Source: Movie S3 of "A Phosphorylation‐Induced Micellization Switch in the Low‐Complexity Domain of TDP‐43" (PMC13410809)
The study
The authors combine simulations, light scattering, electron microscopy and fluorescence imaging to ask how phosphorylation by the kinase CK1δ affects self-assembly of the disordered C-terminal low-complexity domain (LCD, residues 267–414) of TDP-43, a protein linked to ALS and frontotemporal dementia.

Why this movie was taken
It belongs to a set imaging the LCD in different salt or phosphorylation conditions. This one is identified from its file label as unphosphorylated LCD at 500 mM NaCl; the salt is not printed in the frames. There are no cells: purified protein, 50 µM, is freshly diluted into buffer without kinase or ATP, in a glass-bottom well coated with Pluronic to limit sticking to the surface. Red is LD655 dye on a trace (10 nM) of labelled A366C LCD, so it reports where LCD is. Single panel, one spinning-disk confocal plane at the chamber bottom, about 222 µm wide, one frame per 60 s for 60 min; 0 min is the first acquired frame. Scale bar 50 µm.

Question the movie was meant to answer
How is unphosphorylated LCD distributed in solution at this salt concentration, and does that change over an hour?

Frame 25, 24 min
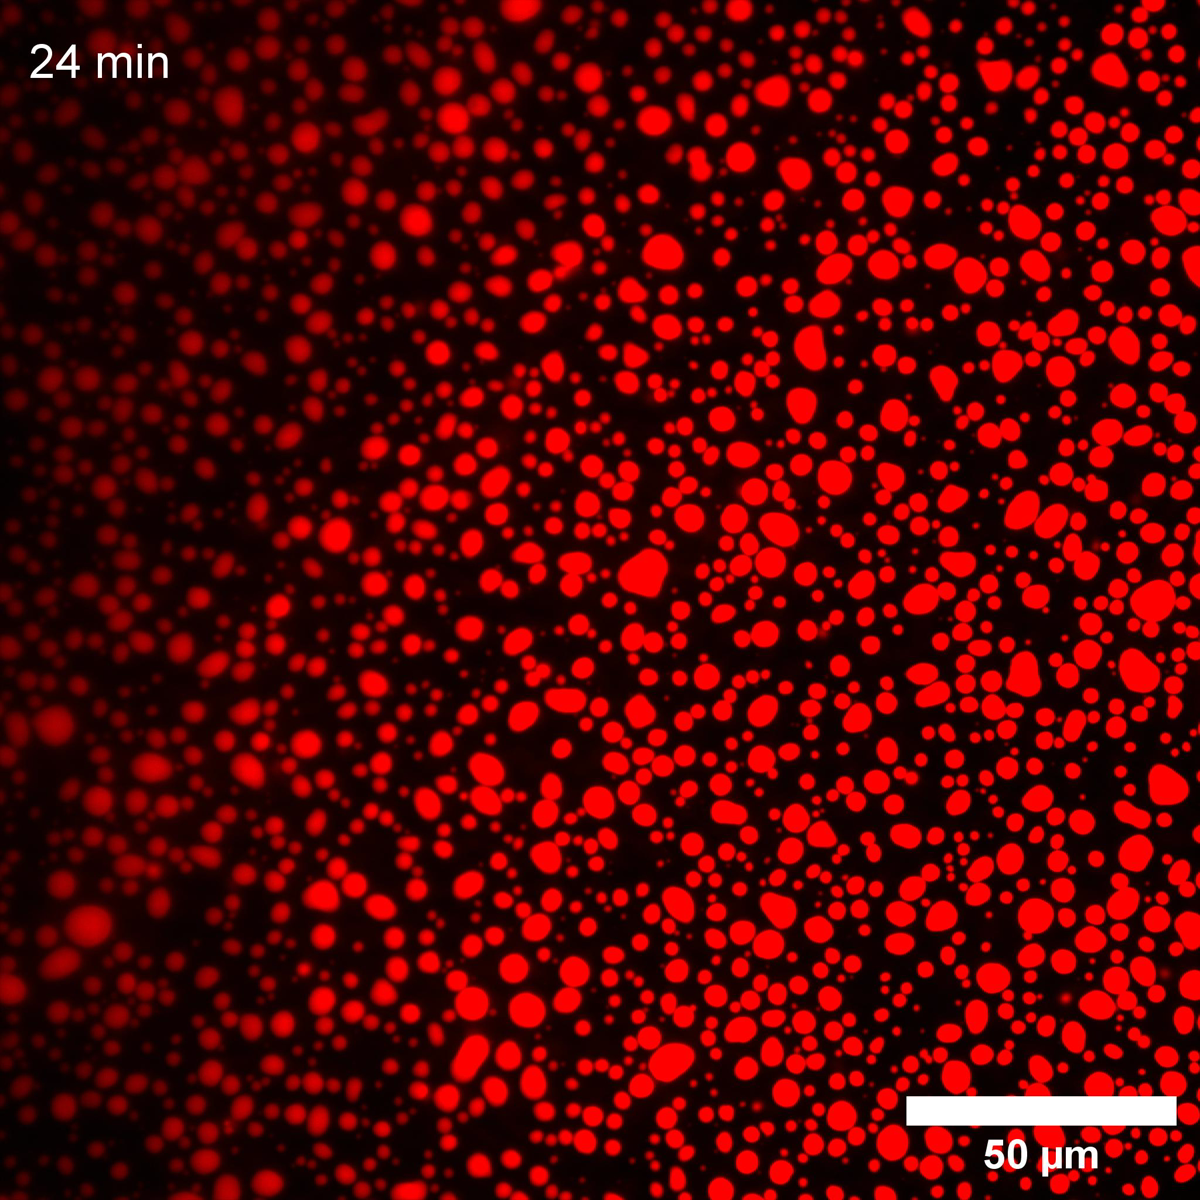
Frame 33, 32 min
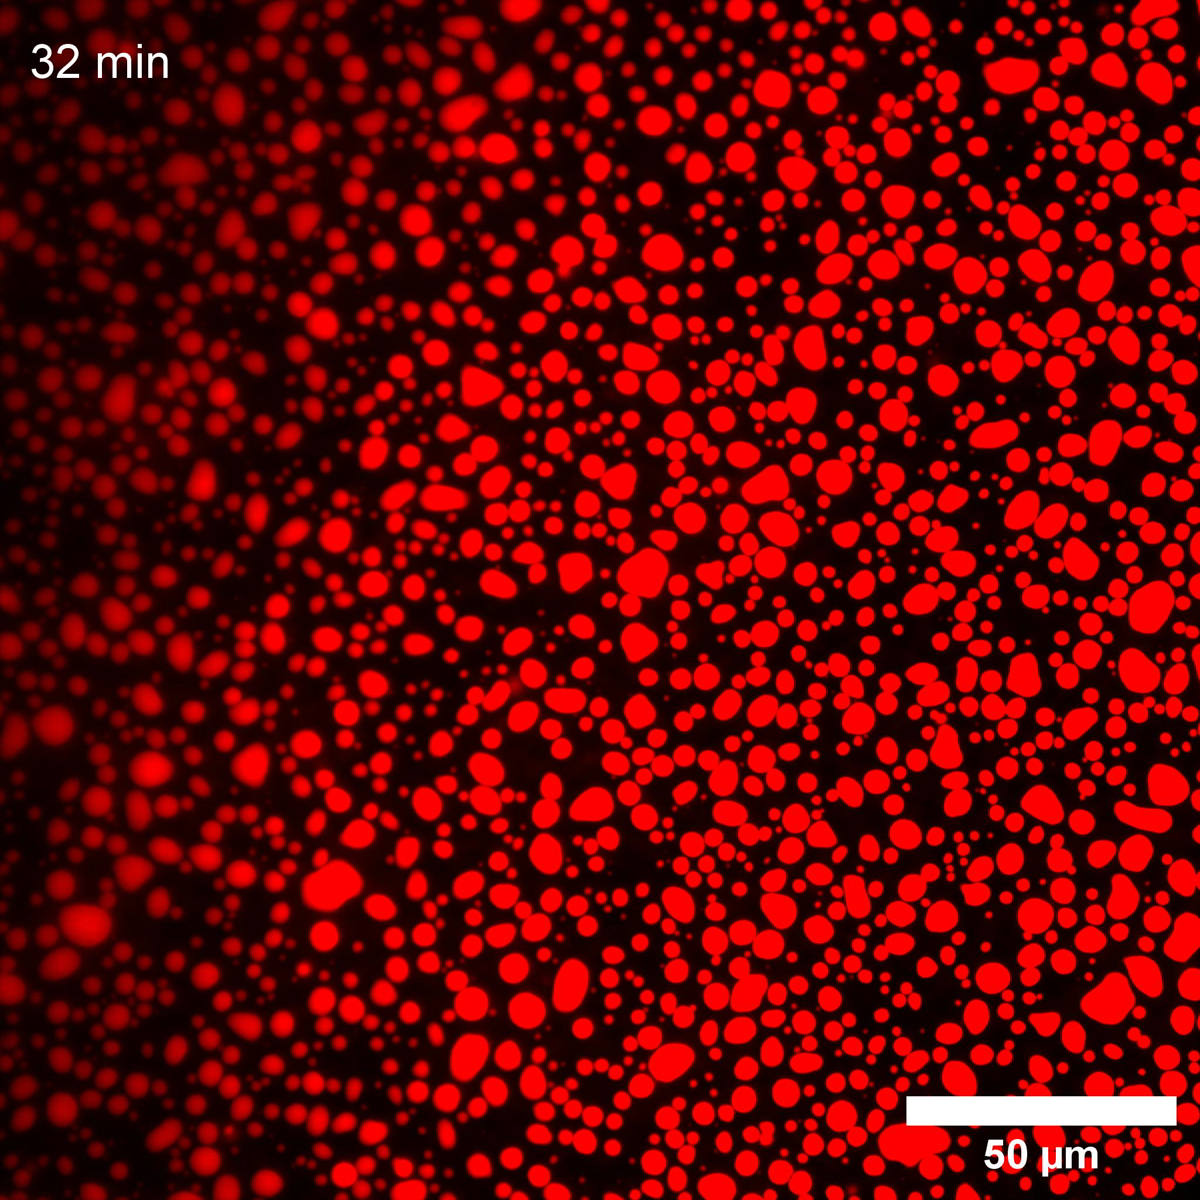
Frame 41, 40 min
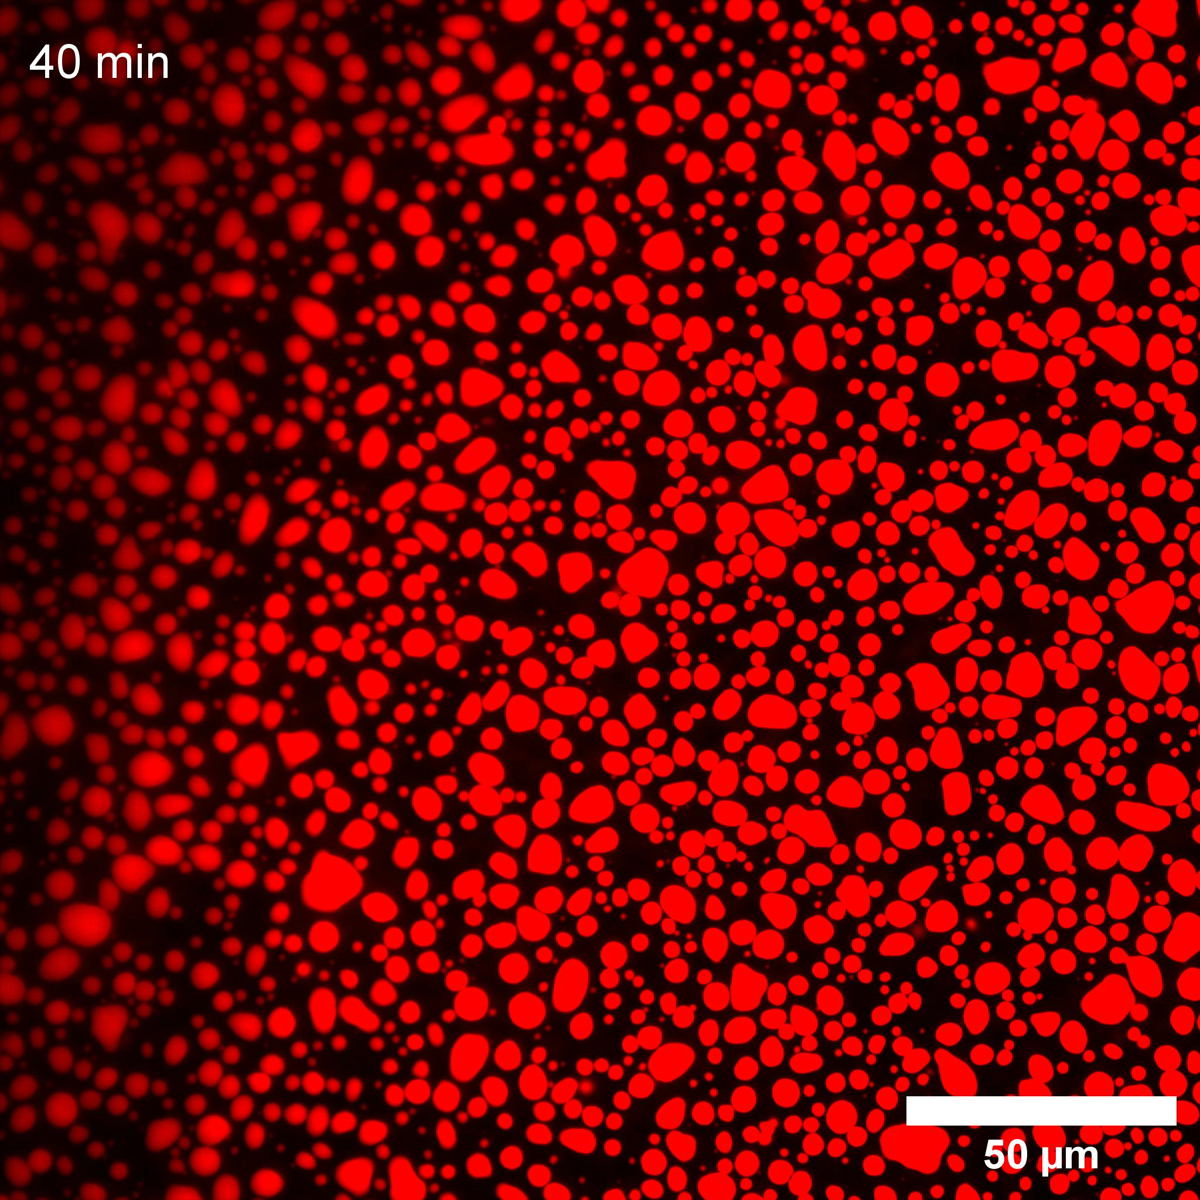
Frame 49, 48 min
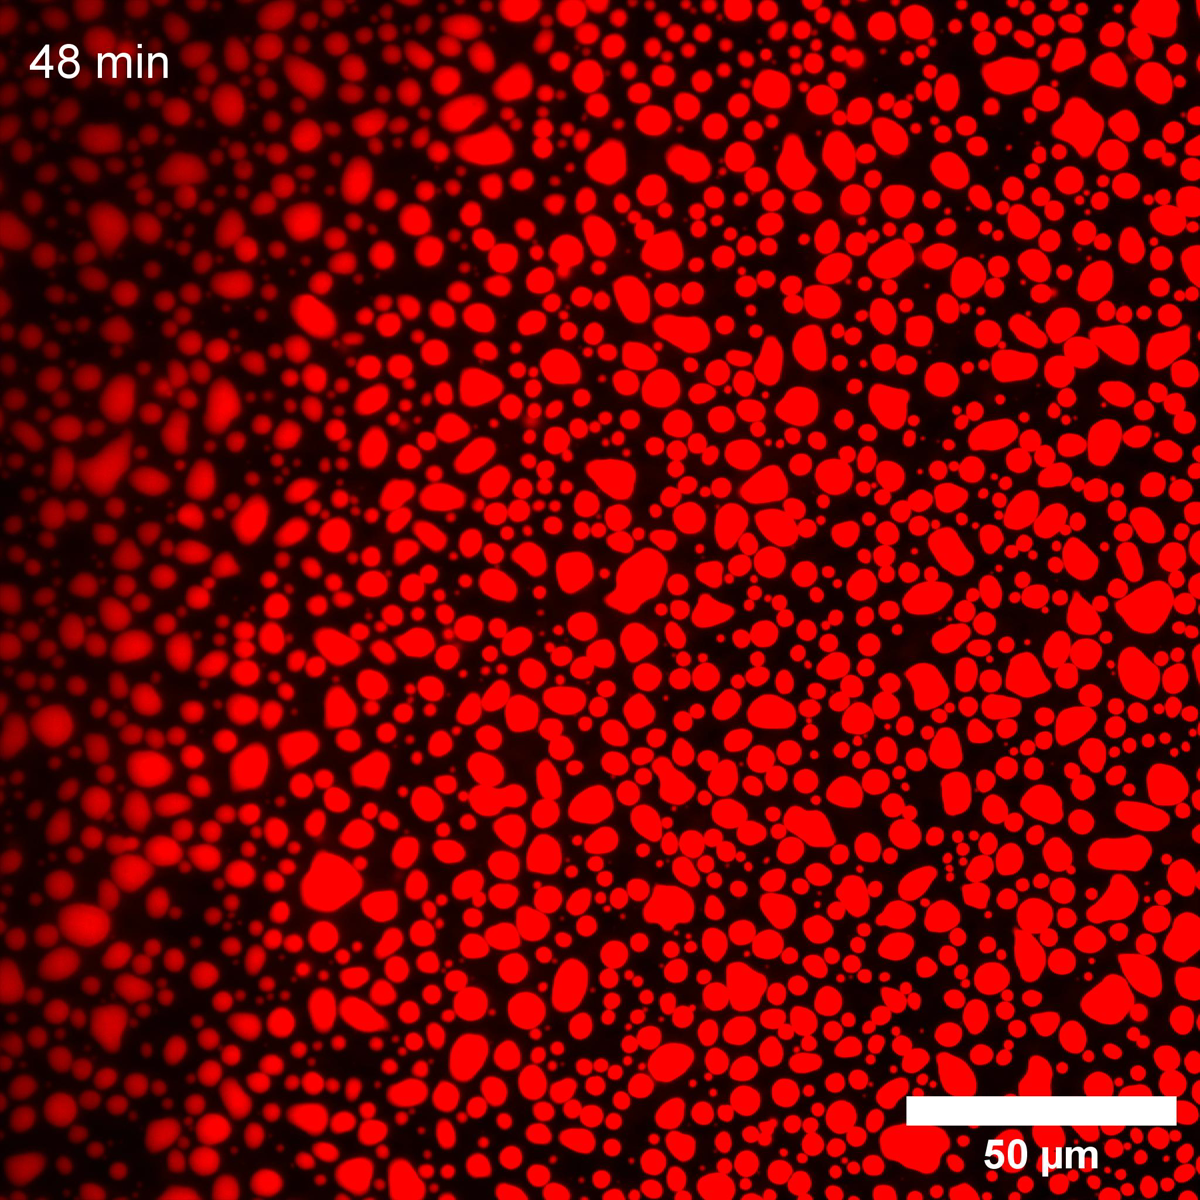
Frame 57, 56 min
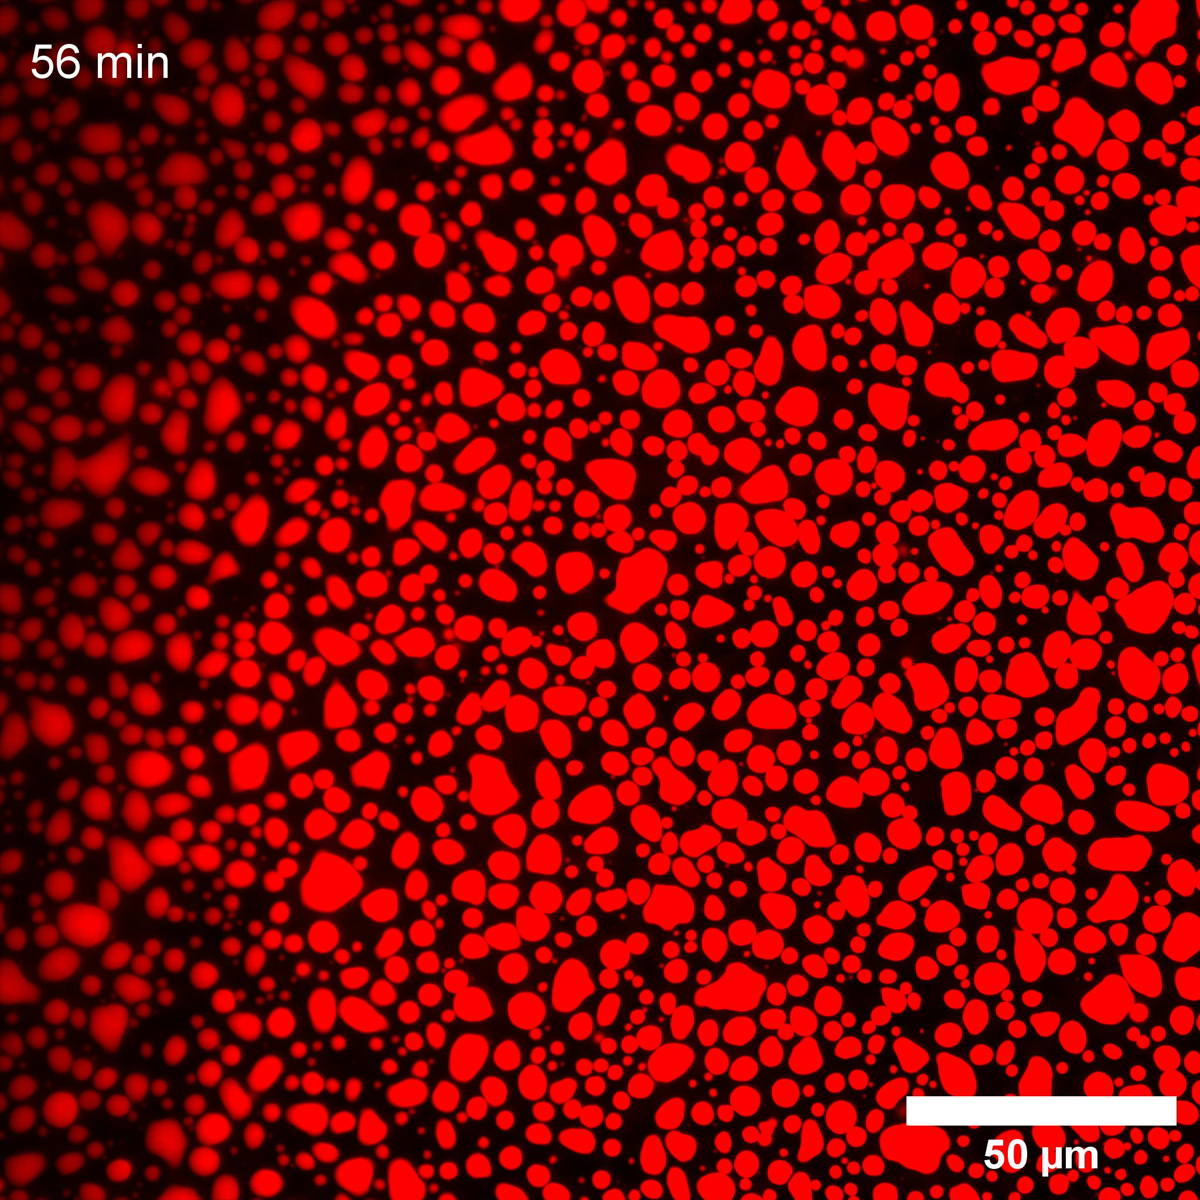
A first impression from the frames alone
Covered floor keeps growing after visible arrivals become rare. Seen and noted earlier: coverage rises from about a third at 24 min to about half at 60 min, while arrivals on open floor fall from a few per minute to about one. Inference: even if as many droplets land unseen on top of others, each arrival would need a footprint equal to a droplet roughly 6 µm wide, larger than most seen landing. Fusion of freely rounding droplets should also reduce footprint at constant volume. Either settled condensate slowly spreads on the glass, it takes up LCD in place, arrivals onto existing bodies are undercounted, or brightening inflates the outlines. The notes treat settling and fusion as the whole budget.

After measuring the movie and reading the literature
Late floor coverage comes mostly from unnoticed landings
Protein droplets on the chamber floor keep covering more area late in the movie mainly through sudden gains that look like new droplets landing on or beside old ones, with slow swelling or spreading adding only a minor share.

Three limits come first. There is no z-stack, so no droplet is seen falling. The 150 mM movie could not be tested. And one check went partly against the reading: at 300 mM, isolated droplets keep growing late.

The first reader saw that TDP-43 LCD condensate keeps covering the floor after landings on bare glass become rare. That holds: coverage rises from 33% to 51% between 24 and 60 min, while new isolated bodies fall to one or two per minute and supply only a tenth of the gain.

Most of the rest comes in sudden local gains. Single bodies or bare floor gaining area within a minute, with no settled neighbour consumed, give 49% of the net increase; joins that also gain a deep new patch give another 31%, though fusion reshaping may contribute there. Basin analysis puts 72-87% in jumps, depending on cut-off, and jump count follows coverage rate (r = 0.98). The clearest cases are 74 round bodies that enlarge concentrically in one minute, against none that shrink equally; 66 of 74 hold the gain two minutes later. On the unsaturated side, 48 of 48 footprint jumps brought more signal and none dimmed at the peak, which speaks for added material rather than sudden flattening. That these are droplets settling from above is inference.

Slow growth was tested directly. In 51 bodies without a join or large jump, footprint grew 10.7%, against 57% needed; after 36 min it grew 0.6% (bootstrap 0-2.4%) while total coverage rose 19%, although 5 of the 51 still grew more than 10%. The measurement recovered injected growth accurately. Brightening of clipped images could produce the small early rise.

At 300 mM, jumps again carry about 82% of the gain, with a looser link to coverage rate (r = 0.71). Forty-six concentric jumps face one shrinkage. But 53 isolated bodies grew 8.2% after 36 min, against 39% needed. Slow growth is thus minor in both movies but stops only at 500 mM; with one movie per salt this difference is a lead, not a result.

The source paper describes coalescence and partial sedimentation and says no quantitative image analysis was done; its Fig. 3d image could not be opened. Of the reader's four options, undercounted arrivals is the main answer at 500 mM, with outline inflation or slight spreading behind the remainder. Settling and fusion are ordinary condensate behaviour, so interest is low. What is added is a budget: growth at this floor is fed mostly by discrete gains and should not be read as slow wetting or ripening.

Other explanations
(a) Slow spreading on glass as main source: about 6%. Against: item 5. For: creep is up to 17% of gain, and in S2 53 isolated bodies grew 12.9% overall and 8.2% (6.9-10.3%) from 36 to 60 min, 21 of 53 by >10%; still far below the 93% and 39% needed there. (b) In-place uptake or ripening as main source: about 4%. Same evidence; bodies below 1.5 µm radius did not shrink. (c) Outline inflation: a 1.4-fold threshold shift inflates area 14.5%, enough for the roughly 11% creep but not 57%. Dim-side bodies (70) brightened 40% with half-maximum area up 4%, quartiles -5% to +13%. About 60% likely to explain most of the creep in the main movie; not tested for S2. (d) Fusion of settled bodies: 344 joins without a deep patch change area by a median +1.6% and give 0.012 of 0.185. Its share of deep-patch joins (0.057) is untested. (e) Sudden depinning at constant volume: disfavoured by 0 of 48 peaks dimming, on the dim side only.

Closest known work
Nearest is PMC13410809 itself (passages opened): same movie, coalescence and partial sedimentation; what is left as new is only the area budget and the flat isolated footprints. PMC10104779 (passages opened): condensates grow by nucleation then merging on collision; in cells and simulations, no chamber floor. PMC12291466 (passages opened): freely suspended PopZ condensates, argued not to coarsen by coalescence or ripening; different protein and conclusion. PMC8784639 (one passage opened): TDP-43 C-terminal droplets aged coverslip-down; no coverage measured in it. PMC10996529 (keyword search inside the paper returned no match): phosphomimic TDP-43 LCD. PMC8924231: abstract opening only. Searches were few and poorly matched, so absence of a budget in print is not established.

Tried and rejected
Whole-component budgets were ambiguous from pixel bridges, so patch depth and fixed basins were used. Maximum-gradient edges gave about 0.09 µm radius gain, half a pixel, biased by clipping; the few larger bodies (6 above 2.5 µm radius) gained 0.16 µm. Growth depends on threshold (8.6% at 91, 19% at 200). Never-stepping basins also grow, 9% and 11% at thresholds 128 and 200. Local-threshold analysis of S1 gave creep of -1.6 to -2.0 times the net gain from blur and was discarded. First concentric-jump count was 75; the rerun with follow-up frames gives 74.

